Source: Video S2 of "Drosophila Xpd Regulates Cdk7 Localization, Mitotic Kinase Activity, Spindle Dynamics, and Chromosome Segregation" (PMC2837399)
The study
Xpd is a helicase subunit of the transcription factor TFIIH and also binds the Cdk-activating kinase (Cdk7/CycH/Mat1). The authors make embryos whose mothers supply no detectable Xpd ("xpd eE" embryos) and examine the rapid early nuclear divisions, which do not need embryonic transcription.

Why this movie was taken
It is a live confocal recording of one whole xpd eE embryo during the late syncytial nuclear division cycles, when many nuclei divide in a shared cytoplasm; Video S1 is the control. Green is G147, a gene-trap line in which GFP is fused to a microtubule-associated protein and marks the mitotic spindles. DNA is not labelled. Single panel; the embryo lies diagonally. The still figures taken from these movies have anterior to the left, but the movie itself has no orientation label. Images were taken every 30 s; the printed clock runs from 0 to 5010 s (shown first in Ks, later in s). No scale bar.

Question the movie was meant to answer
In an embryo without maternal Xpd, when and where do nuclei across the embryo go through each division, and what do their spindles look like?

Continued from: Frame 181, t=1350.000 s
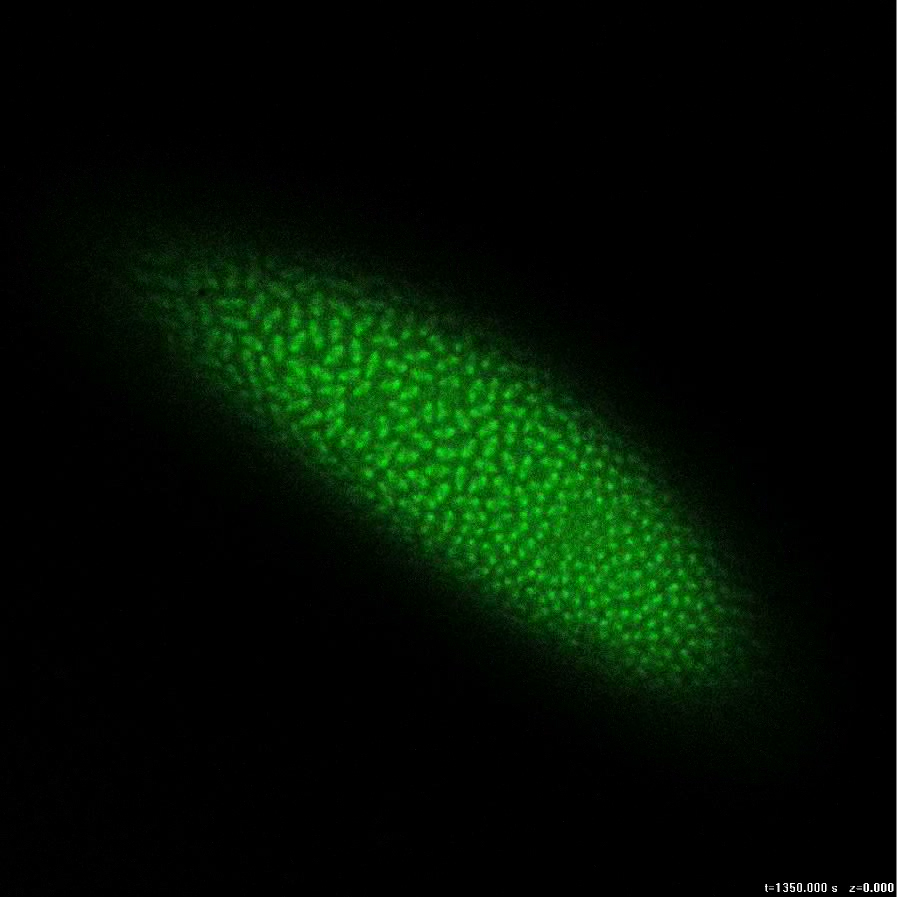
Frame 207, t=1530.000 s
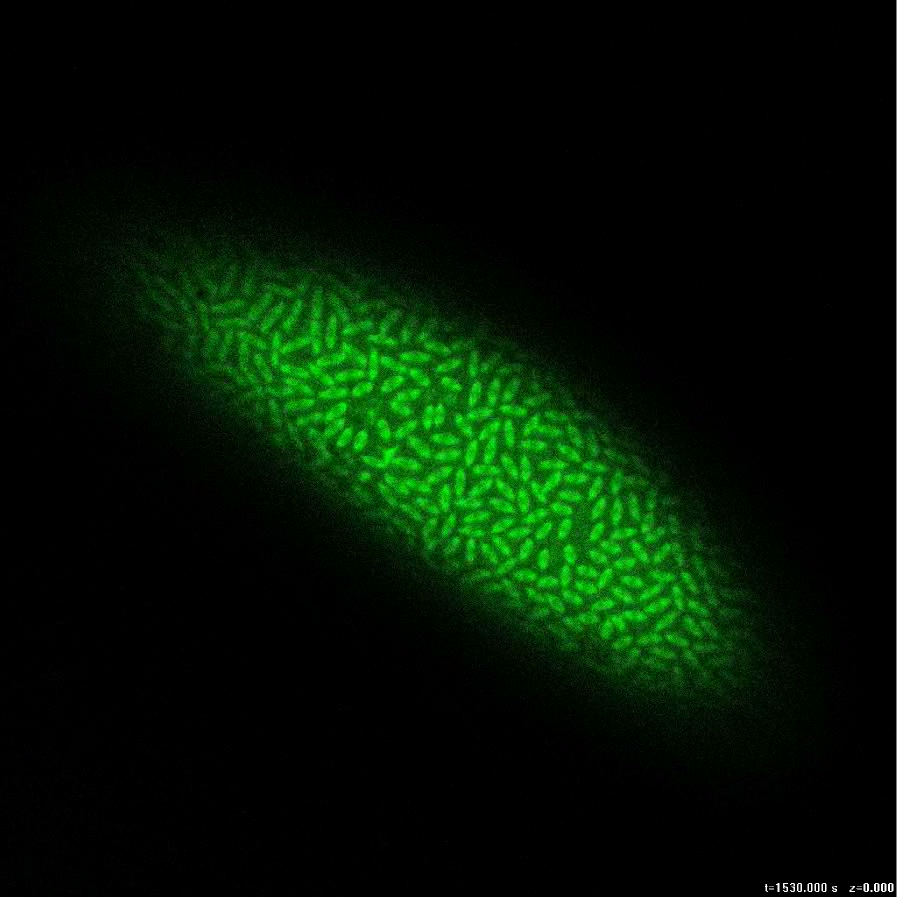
The mitotic wave finishes crossing the embryo, and the end that led now appears to be starting anaphase. Asters toward the lagging end pair up and become short spindles between 1380 and about 1440 s, so the entry lag is about one and a half to two minutes. G147 then marks plump spindles with little change for about a minute, probably metaphase, while the spindle checkpoint restrains the anaphase-promoting complex. By 1530 s many spindles near the leading end are longer and straighter, while those toward the other end remain short: exit seems to follow the order of entry, as expected if each region runs a similar local Cdk1 timer.

Most spindles are bipolar, but a few small patches of cortex hold none, two between the leading end and the middle and one toward the lagging end. Beside the first two, some spindles touch to form a persistent branched cluster and two others lie locked side by side. These could be lost nuclei and fused or multipolar spindles, respectively. The control also has one small spindle-free patch at similar nuclear density, so a gap alone is not specific to Xpd loss. Spindle spacing, scaled to a typical egg, fits mitosis 12.

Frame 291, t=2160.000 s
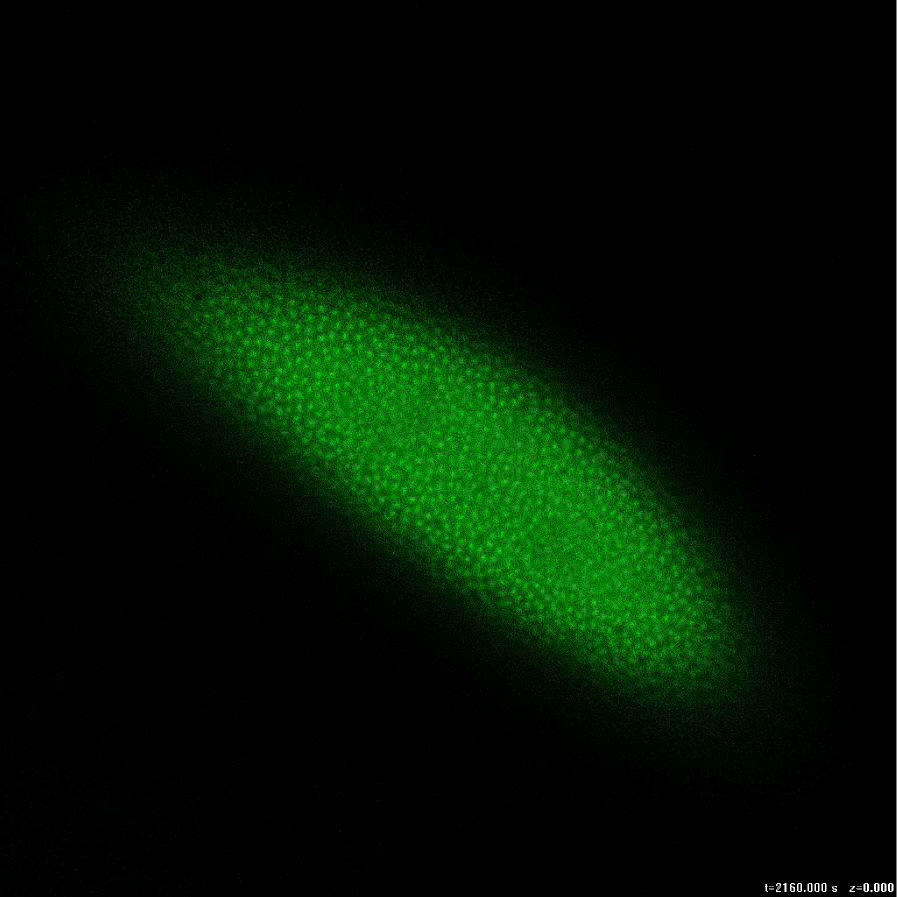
The nuclei leave the second mitosis in the order they entered it, then settle into an interphase with more closely packed foci. At about 1620 s spindles near the leading end have collapsed to short G147-marked bars, probably midzone remnants, while those toward the lagging end are still long, as in anaphase B. The lagging end reaches the bar stage by about 1710 s, so its delay of roughly a minute and a half is carried through exit, supporting a local Cdk1 timer. By 1860 s the bars are gone, and the small foci, probably daughter asters, then sharpen gradually until 2160 s, with no spindles yet.

During exit, two patches between the leading end and the middle and another toward the lagging end hold no bars, and unusually squat, bright bars border the larger ones. The spindles locked side by side leave one square bar, so those nuclei probably did not separate cleanly. Nuclei in the bare patches may have divided abnormally or sunk inward. The branched cluster can no longer be identified, so it did not persist as an arrested figure. Foci now cover most of the surface, but weak contrast leaves small losses unresolved.

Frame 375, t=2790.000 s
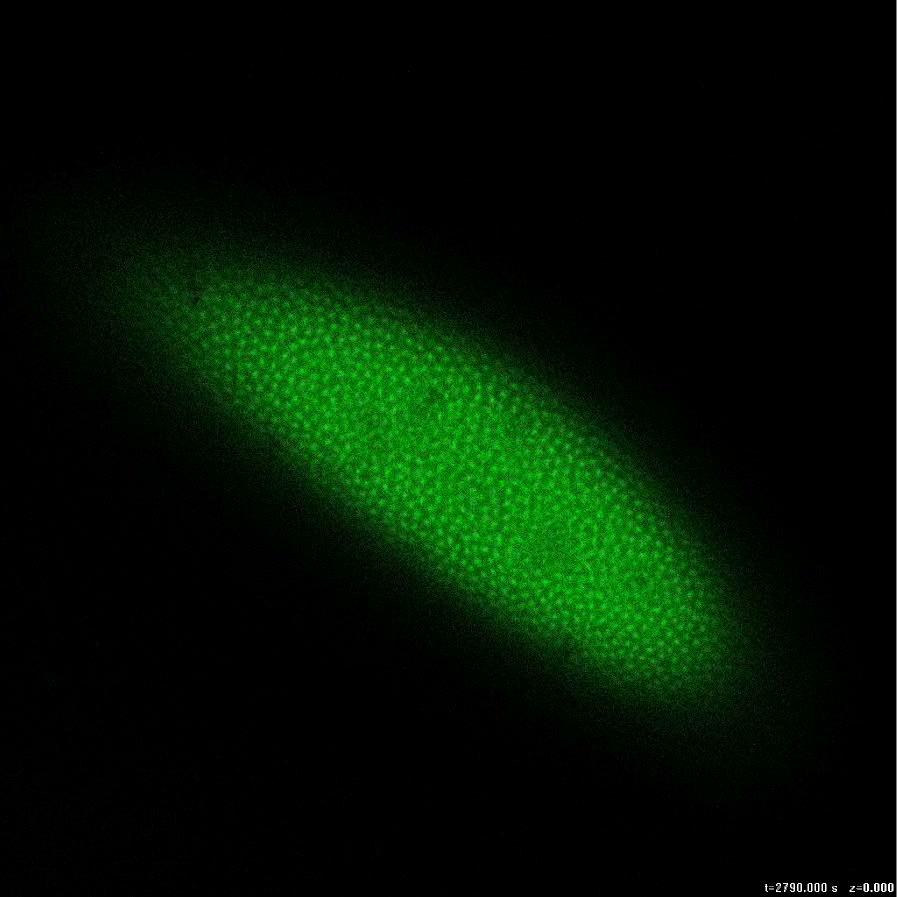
The nuclei stay in interphase throughout these ten and a half minutes, while their microtubule arrays gradually become better defined. G147-marked foci grow sharper and brighter over most of the surface, probably as centrosomal asters mature, and none pair up and fill in to form a spindle. About 15 minutes have passed since the last midzone bars vanished, already longer than the previous interphase of roughly 9–10 minutes.

In normal embryos, rising nuclear density slows DNA replication and engages Chk1, which delays Cdk1 activation, so lengthening is expected. The spacing of the foci, at about two per nucleus, fits cycle 13 rather than the long pause of cycle 14. The control's two preceding interphases last only about 8 and 10 minutes, but its recording ends too early in cycle 13 to show the normal length here, so ordinary slowing and an extra delay from missing Xpd cannot yet be separated.

A small patch between the leading end and the middle, near where bars were missing during exit, stays poor in foci and becomes clearer as its neighbours sharpen. A fainter one lies toward the lagging end. Their persistence supports local loss or sinking of nuclei, though uneven depth remains possible.

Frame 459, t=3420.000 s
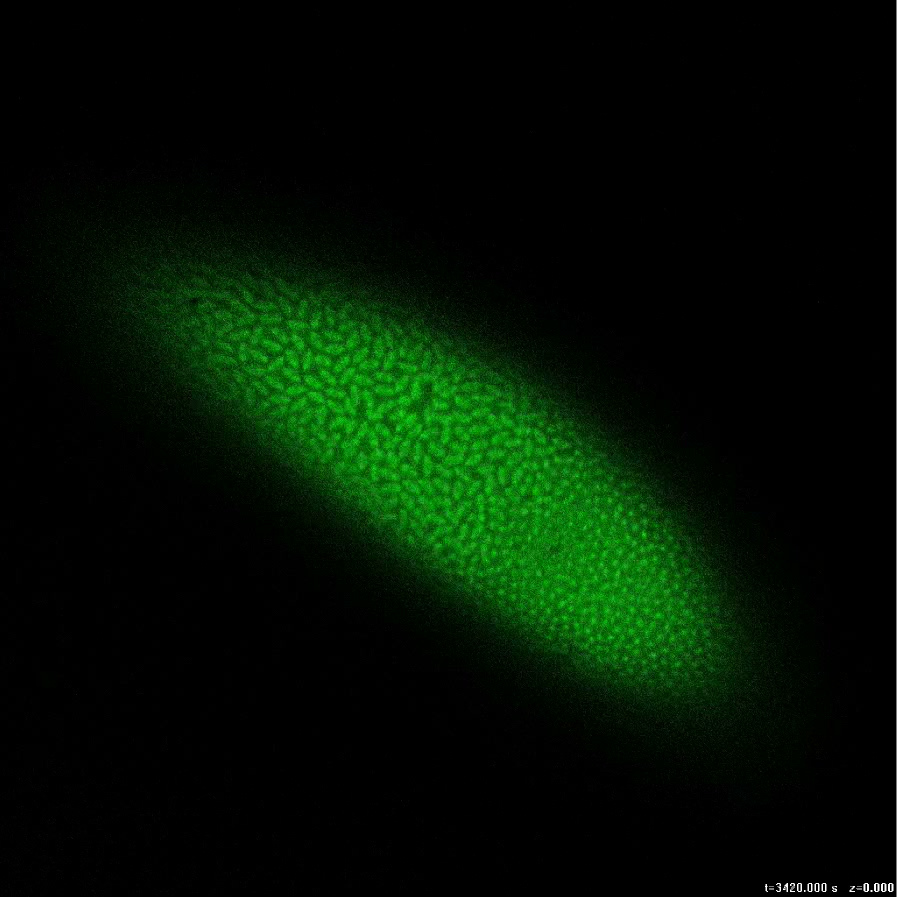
The nuclei enter a third mitosis, again as a wave from the end that led the second. G147-marked asters stay compact until at least 3210 s. By 3330 s short spindles fill the leading end, and by 3420 s plump bipolar spindles cover roughly two thirds of the surface while the far end still holds separate asters. The lag is already at least 90 s, and the front has so far come from one end only.

Spindle spacing, scaled to a typical egg, fits mitosis 13, and any division rules out the cycle 14 pause. About 34 minutes separate the last two spindle assemblies, long compared with roughly 20 minutes for normal cycle 13 at 25 °C. The control's two preceding cycles took about 12 and 16 minutes, so cool imaging probably explains only part of this, although recording temperatures are not given. Weak Cdk1 activation is one possible cause, but embryos lacking Xpd reportedly build up Cdk1 activity normally at mitotic entry [PMC2949746], so slow replication or Chk1 may matter more.

Spindles are now crowded, and some touch neighbours, without proving fusion. The gap between leading end and middle holds no spindles although those around it are in focus, which strengthens local nuclear loss or sinking.

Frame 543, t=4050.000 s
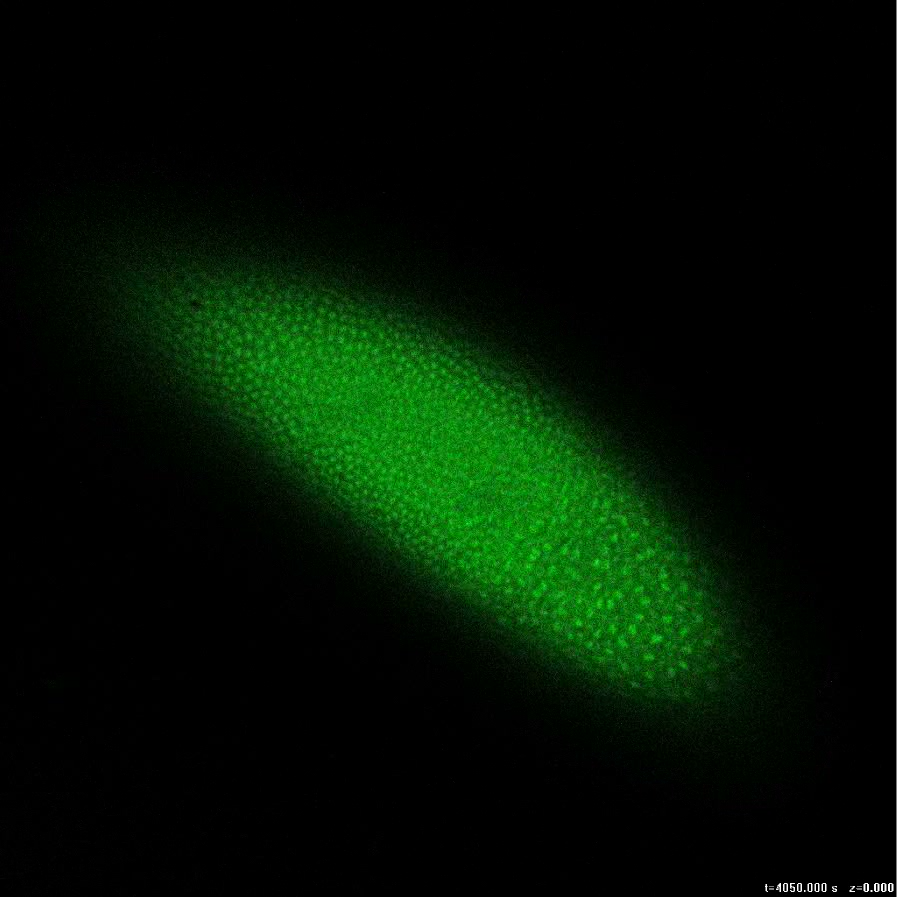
The third mitotic wave crosses the whole embryo from one end and leaves as it came, now slow enough for three cell-cycle states to coexist. Lagging-end nuclei build spindles only between about 3630 and 3690 s, by which time those near the leading end have elongated and, from 3600 s, collapsed to telophase bars. At 3750 s leading-end nuclei are back to small G147 foci, the middle holds telophase bars, and the lagging end still has plump spindles. Bars reach that end at about 3960–4020 s, so the lag is roughly six minutes, against about one and a half to two in the previous mitosis.

Each region still completes mitosis in about five minutes, much as in the control, so coordination between regions slips more than the spindle machinery. Normal waves also slow, but by only about 30% per cycle [PMC3813724], and they run in from both poles. A one-ended, slow front matches what is reported when Xpd is missing or defective [PMC4283652], though a single embryo cannot prove the cause.

Beside the gap near the leading end, a bright, irregular mass appears around 3510–3690 s, probably fused or abnormal spindles, then disperses as its neighbours exit. A smaller gap lies toward the lagging end. Daughter asters now pack more closely.

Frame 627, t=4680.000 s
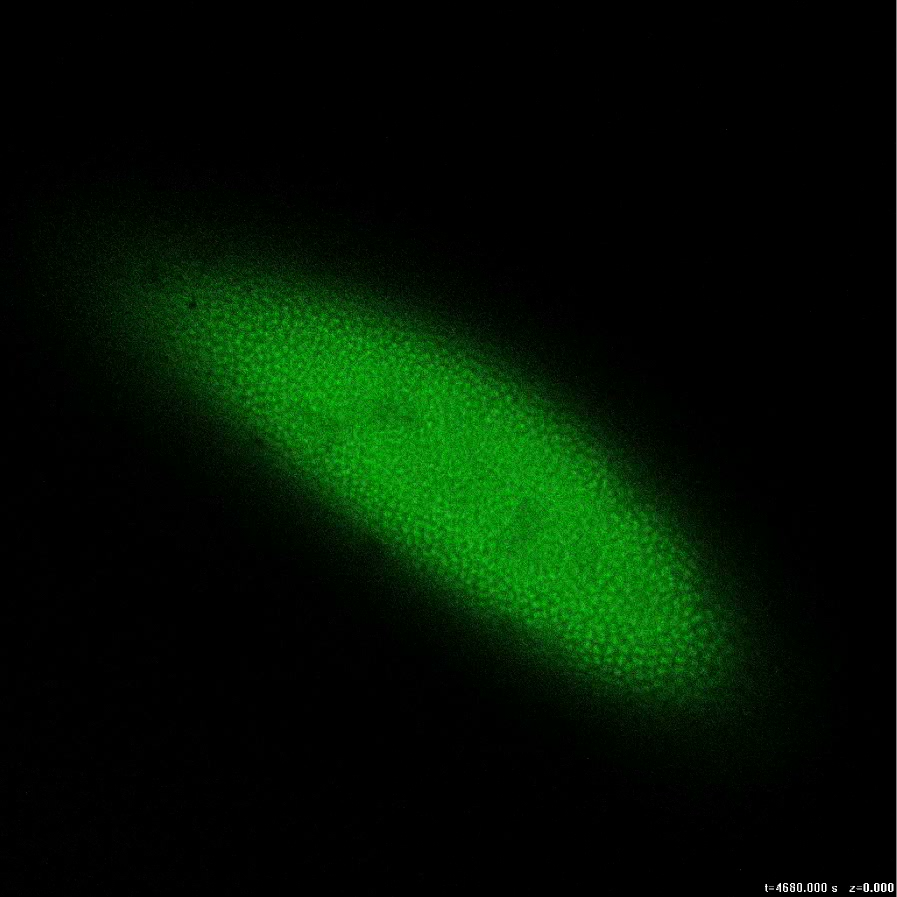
The nuclei complete the third mitosis and the whole visible cortex is back in interphase. Nuclei at the lagging end lose their last telophase bars by about 4170 s, and small G147-marked foci, probably daughter asters, replace them. No spindles appear in the next eight and a half minutes. Interphase has now lasted about 15 minutes near the leading end. The preceding spindles were packed as expected for mitosis 13, so this is probably the long pause of cycle 14, when normal embryos cellularise.

By 4680 s many foci look less round and partly joined into a fine network. Microtubules may be spreading around the nuclei, but focus could also contribute.

The two focus-poor gaps grow clearer from about 4380 s, and a fainter patch appears beside the one nearer the leading end. In other fly embryos, nuclei damaged in mitosis lose centrosome function through Chk2 and sink inward. In xpd mutants, nuclei have been seen to sink while their centrosomes stay at the surface [PMC4283652]; these gaps lack asters too, so inactivated centrosomes or a shifted focal plane would have to be added. Similar loss probably explains the gaps, although sinking is not seen directly and Xpd loss is not proven as its cause.

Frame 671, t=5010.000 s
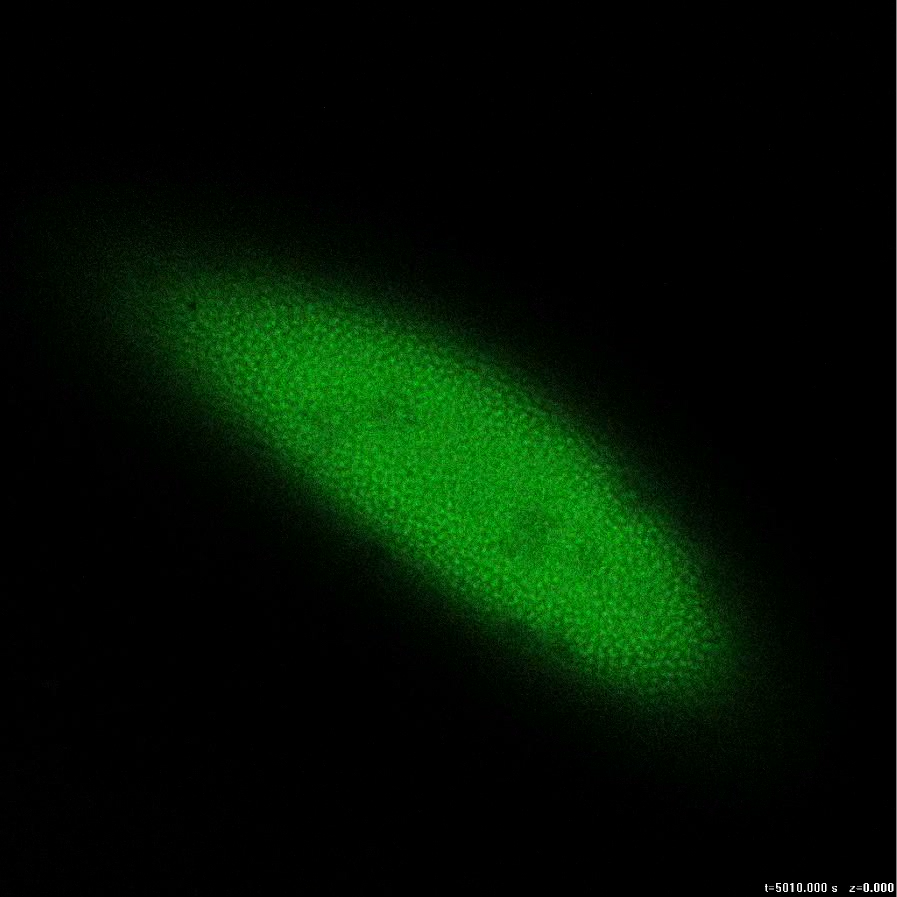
The nuclei stay in interphase to the end of the recording, with no spindle or mitotic wave anywhere on the readable surface. G147 keeps the fine, partly joined texture seen at 4680 s, consistent with microtubules spread around closely packed nuclei. Normal cycle 14 nuclei acquire such microtubule baskets before cellularising, but no furrows are visible here. Leading-end nuclei have been in interphase for about 21 minutes. Nuclear spacing makes cycle 14 likely, but the movie stops before cellularisation could confirm it.

The focus-poor gap toward the lagging end becomes larger and darker, and a small patch appears beside it, while the gaps nearer the leading end persist. Because no division occurs meanwhile, nuclei damaged in the last mitosis are probably still leaving the cortex, though shifting focus could exaggerate this.

Overall, this embryo builds mostly bipolar spindles through three mitoses, but after the first its waves run from one end and slow sharply, and its nuclear layer develops holes. The control divides in fast waves from both ends and shows only one small bare patch, so the loss of coordination stands out more clearly than any spindle defect.

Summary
The nuclei of this syncytial embryo share cytoplasm, and maternal proteins drive them through repeated S phase and mitosis. Rising Cdk1 activity normally turns paired centrosomal asters into spindles; cyclin destruction then lets spindles disassemble. G147 shows three such rounds, probably mitoses 11, 12 and 13 from nuclear spacing. First, asters became bipolar spindles between 0.150 and 0.270 Ks, lengthened around 0.420 Ks, shrank to probable midzone bars by 0.540 Ks and gave way to closer-packed foci by 0.720–0.780 Ks. The blank at 0.750 Ks is an imaging gap. The second round began at about 1290–1320 s and left bars at about 1620–1710 s. The third began near 3300 s at the leading end, and bars cleared from the lagging end by about 4170 s. Nuclei then stayed in interphase until 5010 s, probably cycle 14. Interphases lengthened, waves slowed and became one-ended, and gaps appeared in the nuclear layer.

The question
The movie answers this partly. In the first mitosis entry was nearly synchronous, with the upper-left end last by roughly 30 s (0.210–0.240 Ks) and last to exit. In the next two that same end led: lags were one and a half to two minutes (1320–1440 s) and about six minutes (3300–3690 s at entry, 3600–4020 s at exit). At 3750 s interphase, telophase and metaphase-like nuclei coexisted. The control divides in waves from both ends that cross within about a minute, and one-ended waves are reported for embryos without Xpd [PMC4283652], so this is the clearest difference. Most spindles were bipolar and elongated without visible arrest (0.420 Ks), but a branched cluster and a side-by-side pair (1530 s) and an irregular mass (3510–3690 s) suggest local defects. Unlabelled DNA hides chromosome segregation.

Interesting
1. Interphase stretches far more than mitosis. Spindle assemblies were about 18 and then 34 minutes apart, against 12 and 16 minutes in the control's earlier pair of cycles, whereas assembly to midzone bars took about five minutes locally in both. The delay therefore acts mainly before mitotic entry. Embryos lacking Xpd reportedly raise Cdk1 activity normally at entry but lower it late [PMC2949746], so slow replication or Chk1 deserves testing beside weak Cdk1 activation. I am confident of the timing, not the cause. A Cdk1 sensor with PCNA, in temperature-matched controls and with Chk1 removed, could separate these.

2. Focus-poor gaps persist, and the one toward the lagging end roughly doubles in area after the last mitosis (4680–4860 s). Damaged nuclei may be sinking inward. I am moderately confident of the gaps, less of sinking, because focus shifts and the control has one small gap too. Histone-RFP z-stacks, with Chk2 removed, would test this.

3. The order of entry reverses after the first mitosis: the end that was last becomes the sole leader. That argues against a permanent pacemaker present from the start and suggests that one pole loses its normal role in starting waves as cycles slow. The reversal is clear here, but the cause is a guess. Marking anterior and imaging Cdk1 activity across cycles 11–13 in many embryos would test it.

